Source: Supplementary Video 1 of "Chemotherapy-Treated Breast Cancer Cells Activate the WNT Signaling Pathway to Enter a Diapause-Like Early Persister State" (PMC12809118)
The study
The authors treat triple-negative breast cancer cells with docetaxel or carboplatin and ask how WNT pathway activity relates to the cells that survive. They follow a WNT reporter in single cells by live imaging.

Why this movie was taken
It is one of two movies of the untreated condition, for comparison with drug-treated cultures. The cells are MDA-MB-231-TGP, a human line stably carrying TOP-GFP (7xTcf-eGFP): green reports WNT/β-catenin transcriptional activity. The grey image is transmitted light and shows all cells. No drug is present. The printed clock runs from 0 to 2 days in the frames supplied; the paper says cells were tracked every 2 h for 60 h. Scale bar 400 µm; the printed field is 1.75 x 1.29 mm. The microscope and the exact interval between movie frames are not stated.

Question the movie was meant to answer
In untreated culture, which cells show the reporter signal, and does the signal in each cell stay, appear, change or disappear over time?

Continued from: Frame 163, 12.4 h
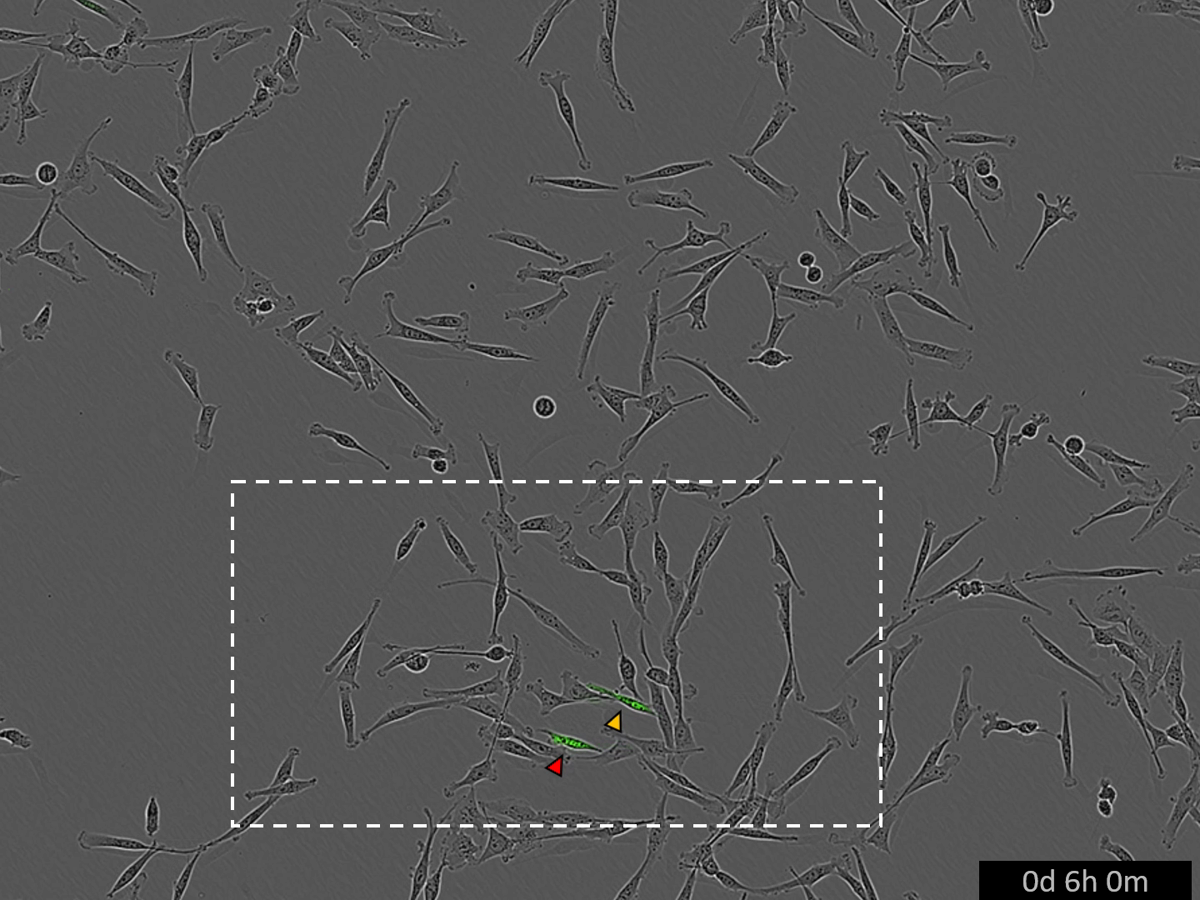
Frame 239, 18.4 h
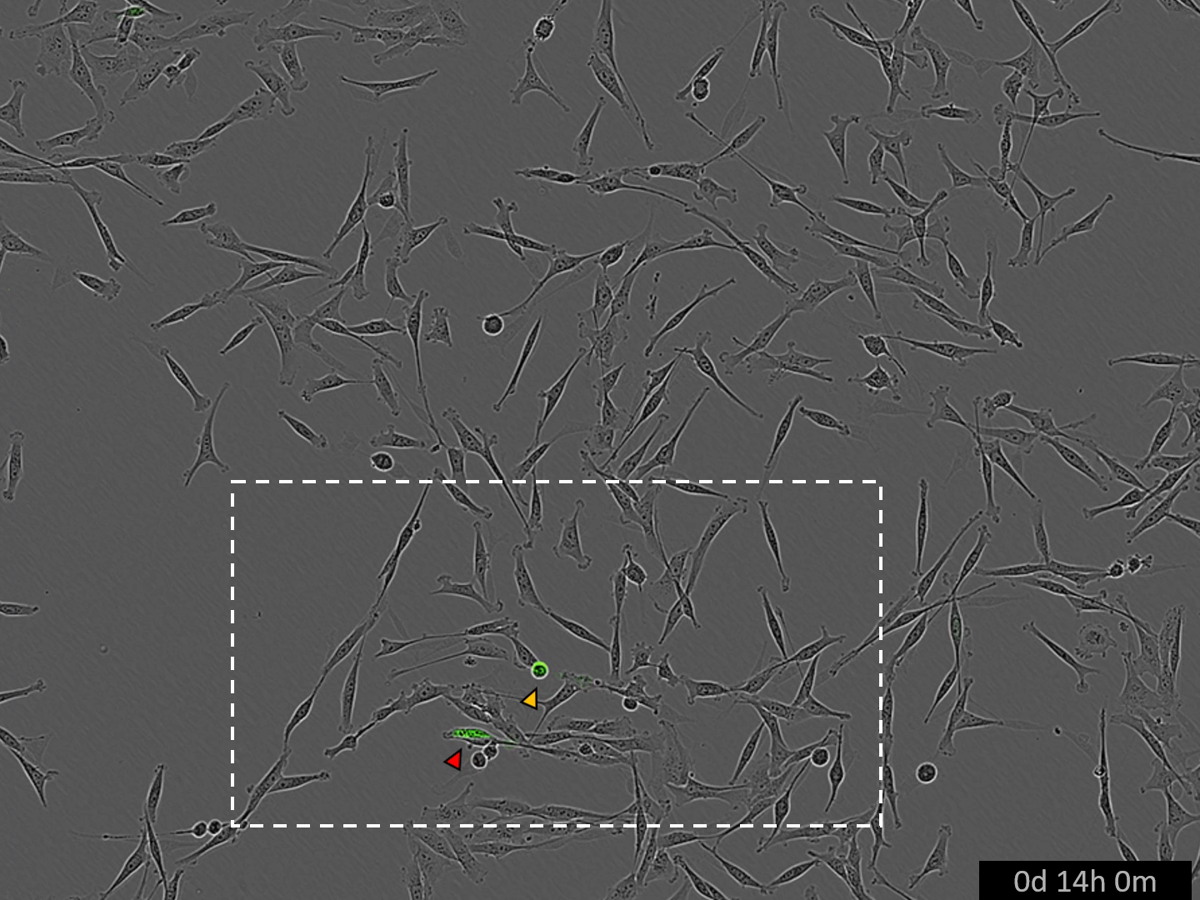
The two marked cells keep TOP-GFP to 14 h through large changes in shape and adhesion. The red-marked spindle rounds up between 8 and 10 h, is still round at 12 h, and by 14 h has flattened into a single bright, elongated cell. Its reporter state outlasts a cycle of rounding and re-spreading. This could have been an attempted mitosis, but there is no second positive daughter, and the re-spread cell's total signal is no lower than before rounding, so its GFP was not shared equally with a sister. The round cells beside it lack detectable GFP and are unlikely to be its progeny.

The yellow-marked cell stays spindle-shaped to 10 h, then forms a round body with a green tail at 12 h and an isolated sphere at 14 h, having drawn in its tail. The faint streak nearby is the 12 h tail showing through a blended exposure, not a fragment or second cell. Rounding thickens the cell and concentrates GFP along the light path, so brighter spheres need not mean more TCF-driven transcription.

No immediate neighbour has switched on, but a spindle just outside the boxed area, unlabelled to about 10 h, shows weak TOP-GFP by 14 h. This may be new TCF-driven activity crossing detection.

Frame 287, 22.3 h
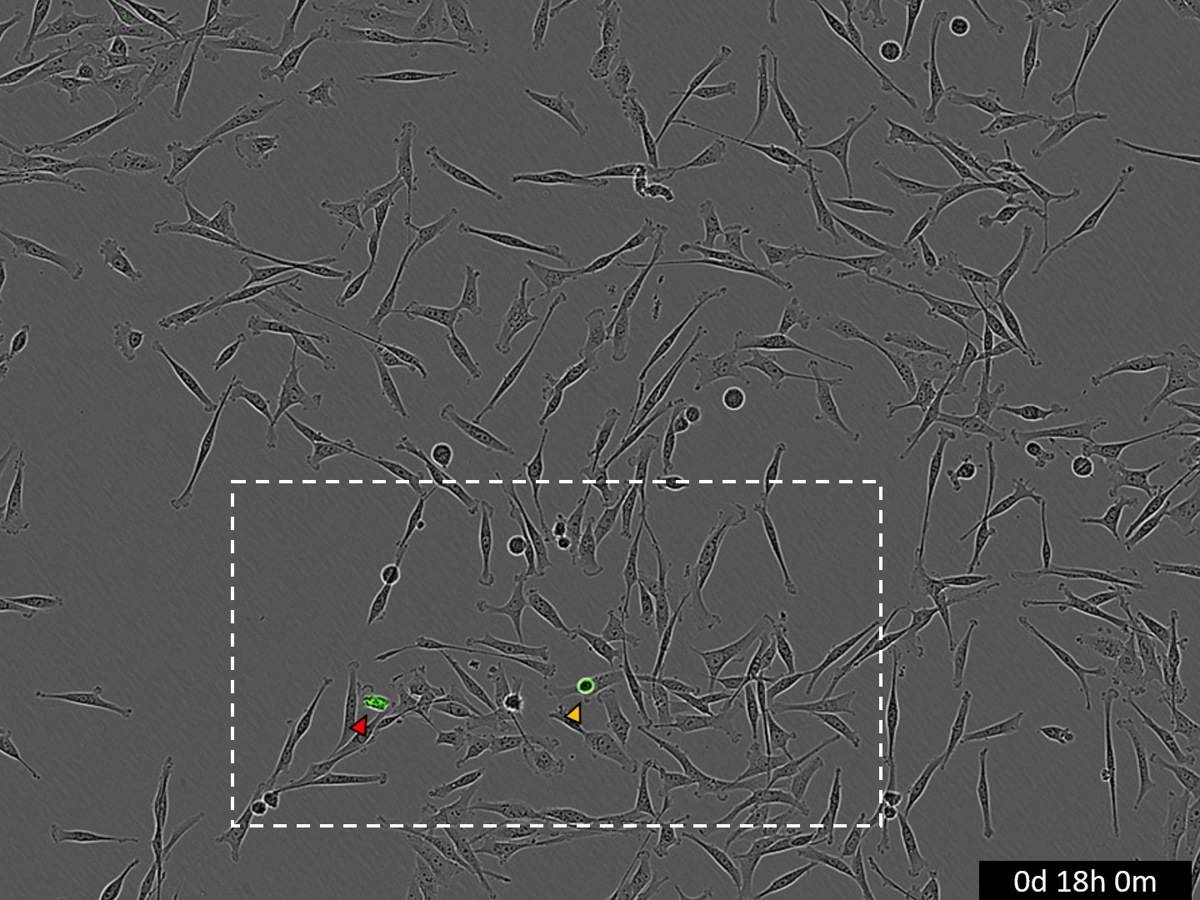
Both marked cells keep TOP-GFP to 18 h, but their behaviours now diverge. The red-marked cell is crawling: it is a spindle at 16 h and a compact body at 18 h, having moved about 45 and then 60 µm per 2 h. It has changed neighbours again, so its reporter state travels with the cell rather than depending on a fixed contact.

The yellow-marked cell remains a smooth sphere, displaced about 40 µm per interval, with no daughters visible. Rounding that lasts at least 4 h is long for normal mitosis, so delayed division, weak attachment or early death are all possible. Its bright rim says little about TCF activity.

Outside the boxed area, the spindle that had become weakly positive rounds into a tight doublet at 16 h with TOP-GFP in both halves. This is probably a division in which both daughters inherit GFP. By 18 h spread cells lie there with barely detectable signal. Halving of the GFP and flattening of the cells could explain that loss, so it need not mean that WNT signalling stopped. The cell at the upper edge stays positive at roughly its 12 h level. No persistent new reporter-positive cell is evident, while unlabelled cells keep rounding up.

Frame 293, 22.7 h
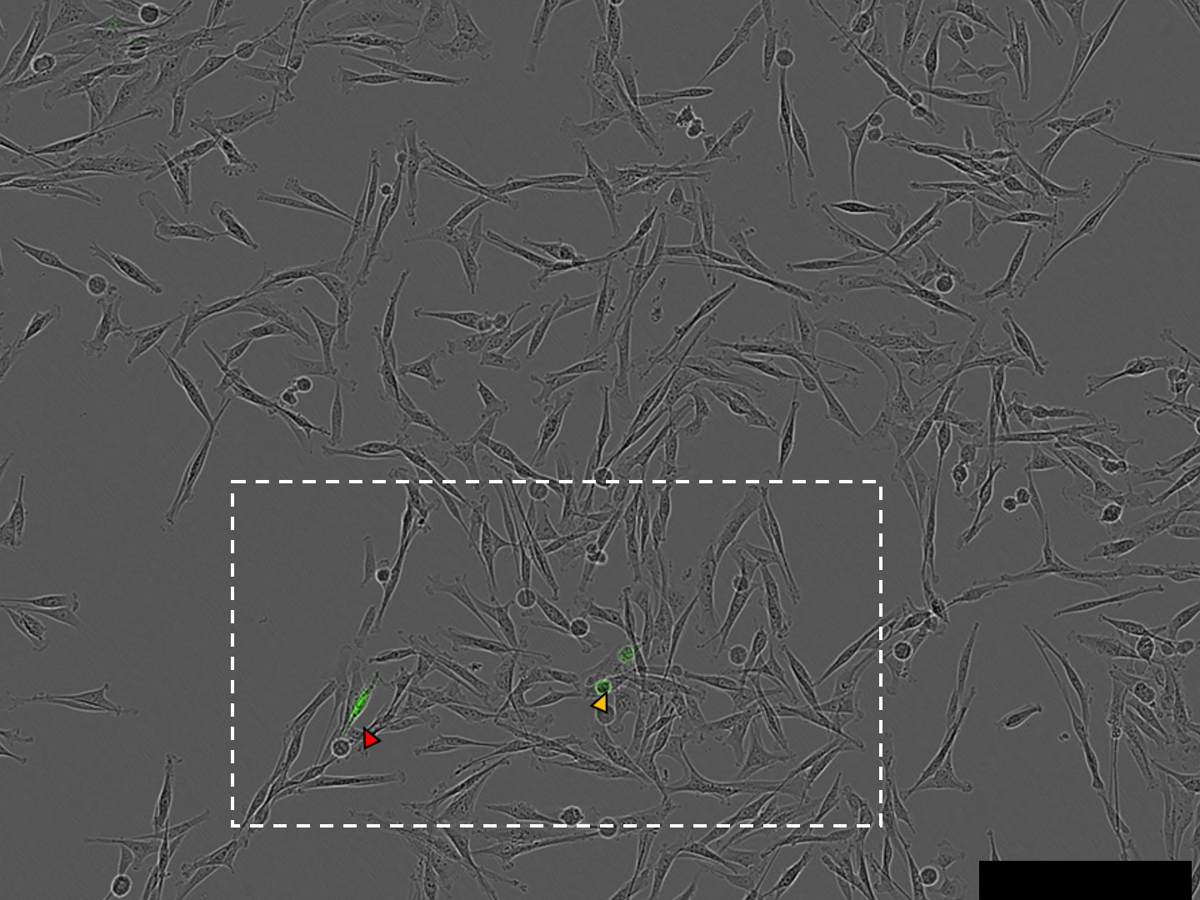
The red-marked cell keeps TOP-GFP as it changes from a compact body into a long spindle with a thin process at each end. Its reporter state has now persisted through another round of shape change typical of a crawling mesenchymal-like cell.

The yellow-marked cell's fate is unresolved: a reporter-positive sphere and, about 40 µm away, a dimmer irregular body with a short process lie where one cell might be expected. They could be daughters sharing inherited GFP, but the clock is blank and unlabelled cells also show through one another, so this picture probably blends two time points after 18 h. The spacing fits the distance this cell drifted per 2 h before, so one cell seen at two moments is more likely than division, and the irregular outline suggests that it is beginning to re-attach. For the same reason, neither its weaker signal nor the denser culture can be read as loss of TCF-driven transcription or rapid proliferation.

The faint upper-edge signal persists, and no clearly new positive cell can be identified. A clean later exposure should show whether one or two cells exist.

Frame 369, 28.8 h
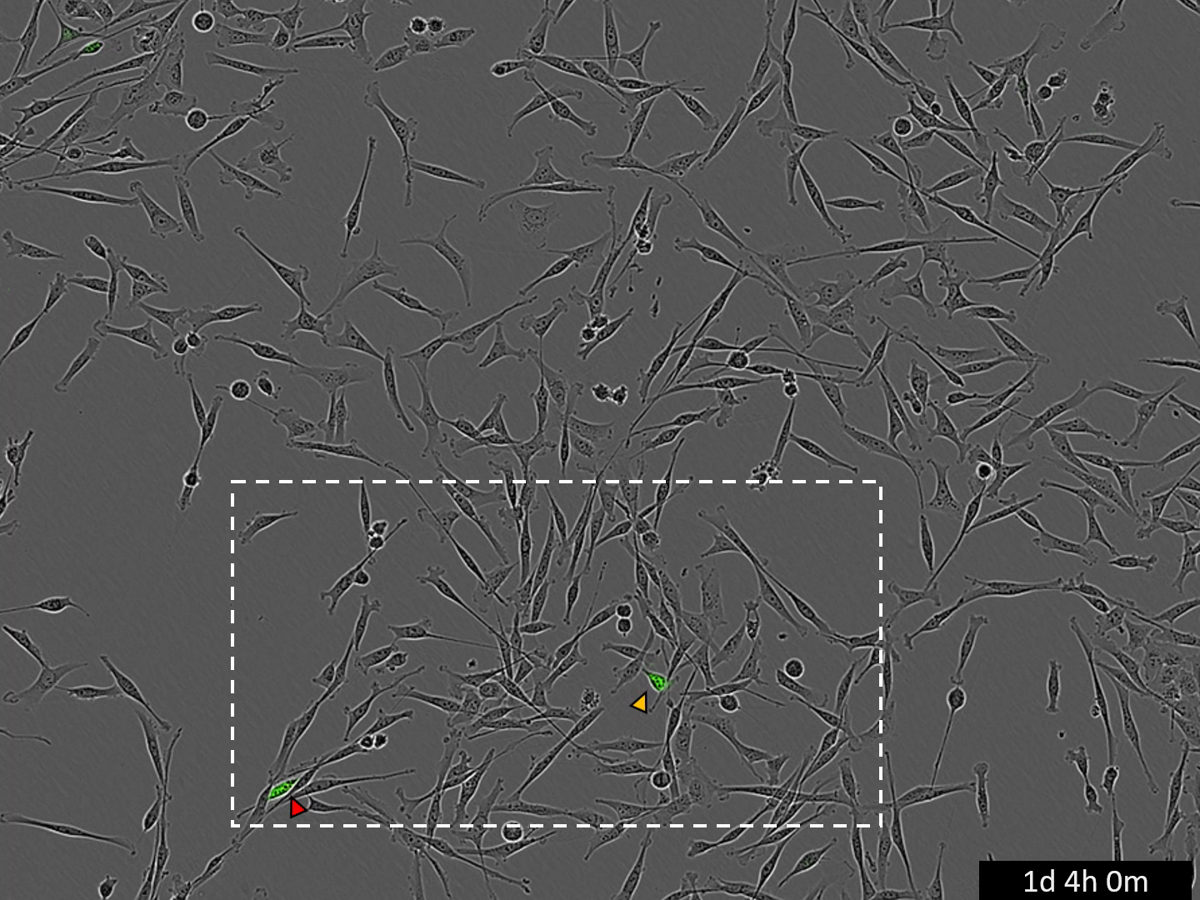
The yellow-marked cell survives its long rounded phase. At 22 h it is a single irregular body with a short process, beginning to re-attach; it is a sphere again at 24 and 26 h, then by 28 h an angular, spread cell that still carries TOP-GFP. The two bodies in the last note were therefore one cell at two moments. Re-spreading argues against early death, and with no second positive daughter visible, repeated rounding may reflect weak adhesion or delayed or failed division.

The red-marked cell migrates in a burst, about 120 µm between 22 and 24 h, then nearly stalls among spindles at the cluster edge, still positive. Retaining clear signal to 28 h makes some continued TCF-driven synthesis more plausible, but slow GFP turnover without dilution by division could also explain it.

New weak activity appears at the upper right, where a spindle is faintly positive at 22 h and a round cell clearly so at 24 h. By 26–28 h a pair of small spread cells carries a trace of signal there, either daughters or neighbours that have met. The upper-left group holds two separate positive cells from 24 h, one round then angular, one a spindle. Most cells stay unlabelled; several form round doublets, probably divisions, while a few lumpy clusters may be dying.

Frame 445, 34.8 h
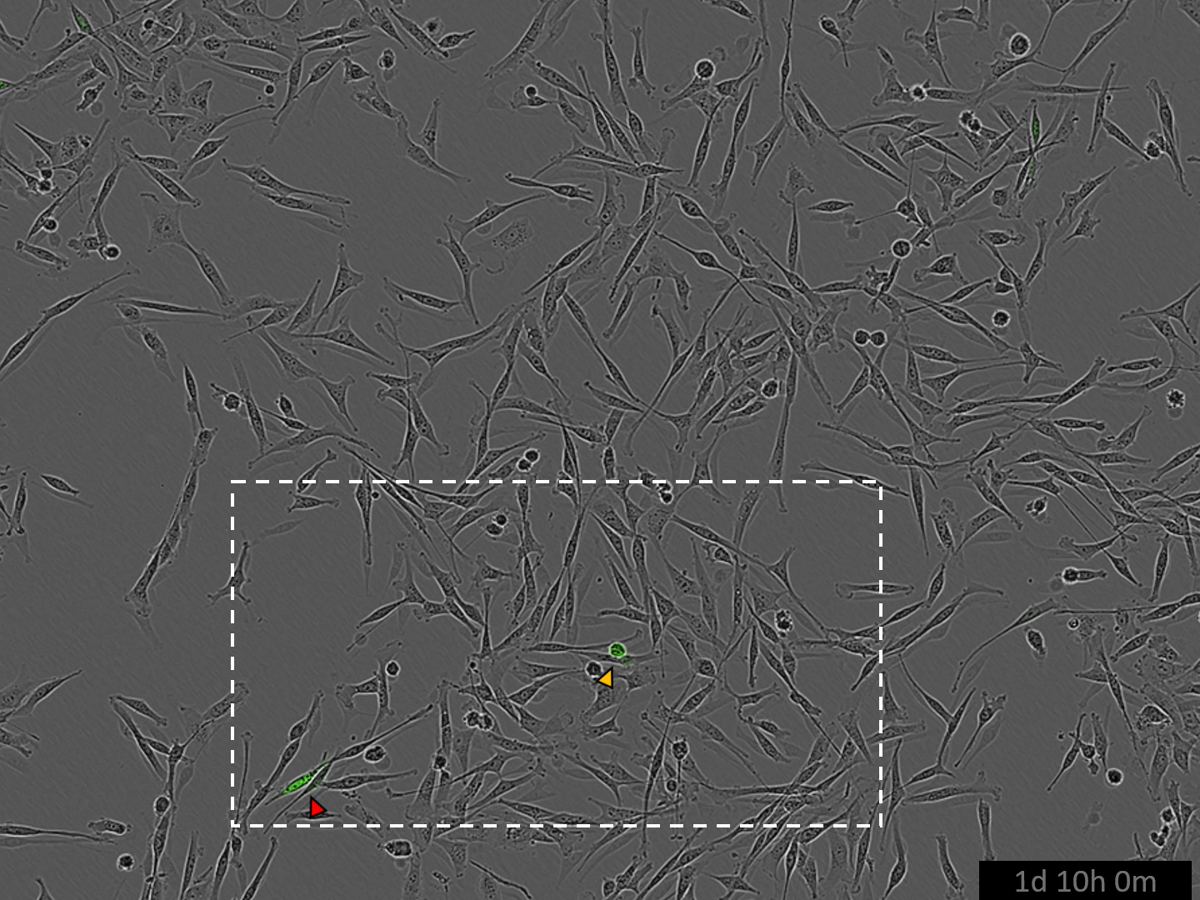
The yellow-marked cell fails to hold the attachment it made at 28 h: it is compact at 30 h, angular again at 32 h and a sphere by 34 h, drifting 13–31 µm per 2 h. Repeated rounding without two positive daughters fits unstable adhesion better than one prolonged mitosis, so its re-spreading was weaker evidence of recovery than I suggested. It keeps TOP-GFP.

The red-marked cell has largely stopped migrating. It moves only about 25 µm in 6 h, lengthening among the same spindles and still positive, so its reporter state persists in both crawling and near-stationary phases.

The faint pair at the upper right strengthens: one cell shows TOP-GFP at 30 h, both are adjacent positive spindles by 32 h, and their combined signal rises about fourfold from 30 to 34 h without rounding. That fits TCF-driven GFP accumulating in cells already inside the view. The two upper-left positive cells move apart, one reaching the left edge by 34 h.

Below the boxed area, a cell faintly positive at 28 h is a bright sphere at 30 h, but by 32 h only small spread cells with a trace of signal lie there. Division and flattening could thin its GFP below detection, so brief brightness in a round cell is not stable activation.

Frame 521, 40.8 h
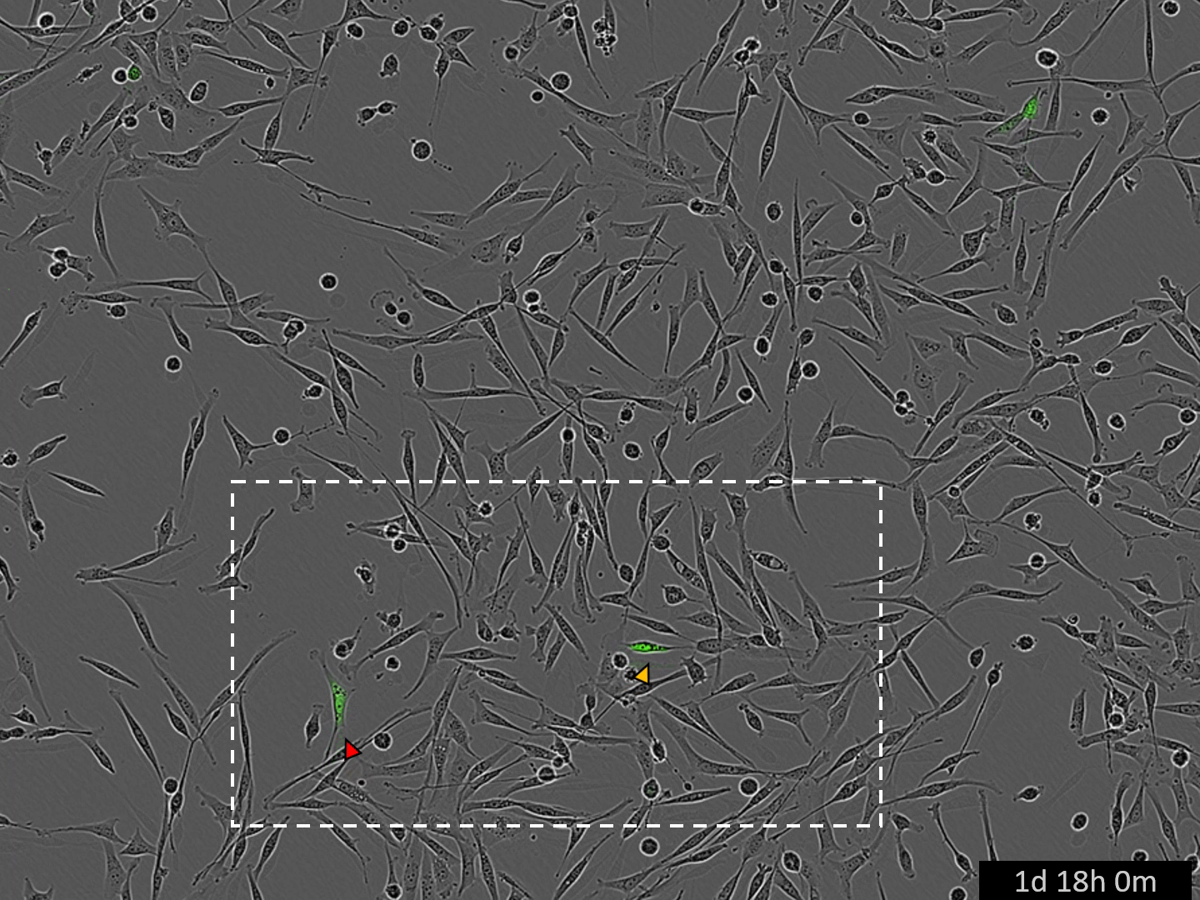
The clearest change is in the upper right, where both weakly positive cells gain TOP-GFP. They lie side by side at 36 h, separate at 38–40 h and are together again at 42 h, when one is much the brighter. Their combined signal rises about fourfold between 34 and 42 h while they stay spread, so GFP is accumulating rather than being concentrated by rounding. These cells have probably entered a β-catenin/TCF-active state. They were in view while still faint, so arrival of already bright cells does not explain it.

The yellow-marked cell, still a sphere at 36 h, re-attaches by 38 h, extends a long process at 40 h and remains a spindle at 42 h. It has no second positive daughter nearby, so its rounding was reversible. The red-marked cell leaves the spindle bundle, ending about 90 µm away after 8 h. Both keep TOP-GFP, making some continued synthesis likelier than passive carry-over.

In the upper left, one positive cell moves out over the left edge; a round positive cell at 40–42 h is probably the other. More unlabelled cells are rounded, probably many in mitosis, though detachment could contribute.

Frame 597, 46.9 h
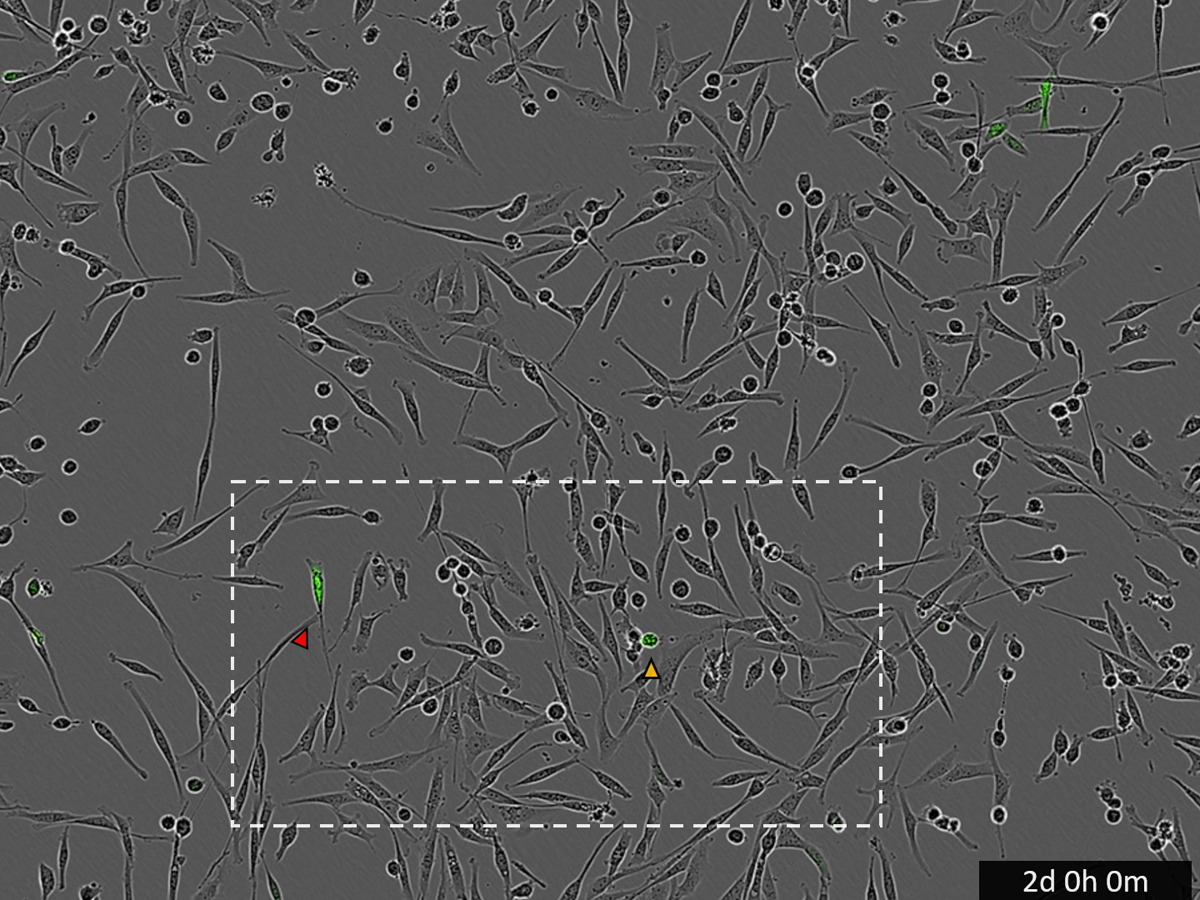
Reporter activity now involves more cells in the upper-right group. Its two bright cells brighten further, one stretching into a thin spindle. Beside them, a small spindle that was already in place but unlabelled at 42 h is clearly positive by 46 h, and a fourth cell is weakly positive. Recruitment of an unlabelled neighbour favours local activation over inheritance for that cell, though contact, shared WNT ligand and coincidence cannot be separated.

Other weak signals are less secure. A slender cell at the left edge is faintly positive at 46 h and has rounded beside debris by 48 h, when a bright patch also lies on a neighbouring spindle. A round cell just left of the boxed area is faintly positive at 46 and 48 h. Rounding, autofluorescence of dying cells or transferred debris could contribute.

The red-marked cell speeds up from 44 h, travelling about 120 µm by 48 h with a thin trailing process. The yellow-marked cell rounds up by 44 h and remains one sphere, another reversal of attachment without visible daughters. Both keep TOP-GFP. The upper-left round cell re-spreads into a positive spindle by 44 h and moves deeper into the view by 46 h, but is not detected there at 48 h. It may have moved away or dimmed; a positive cell at the left edge may be a newcomer.

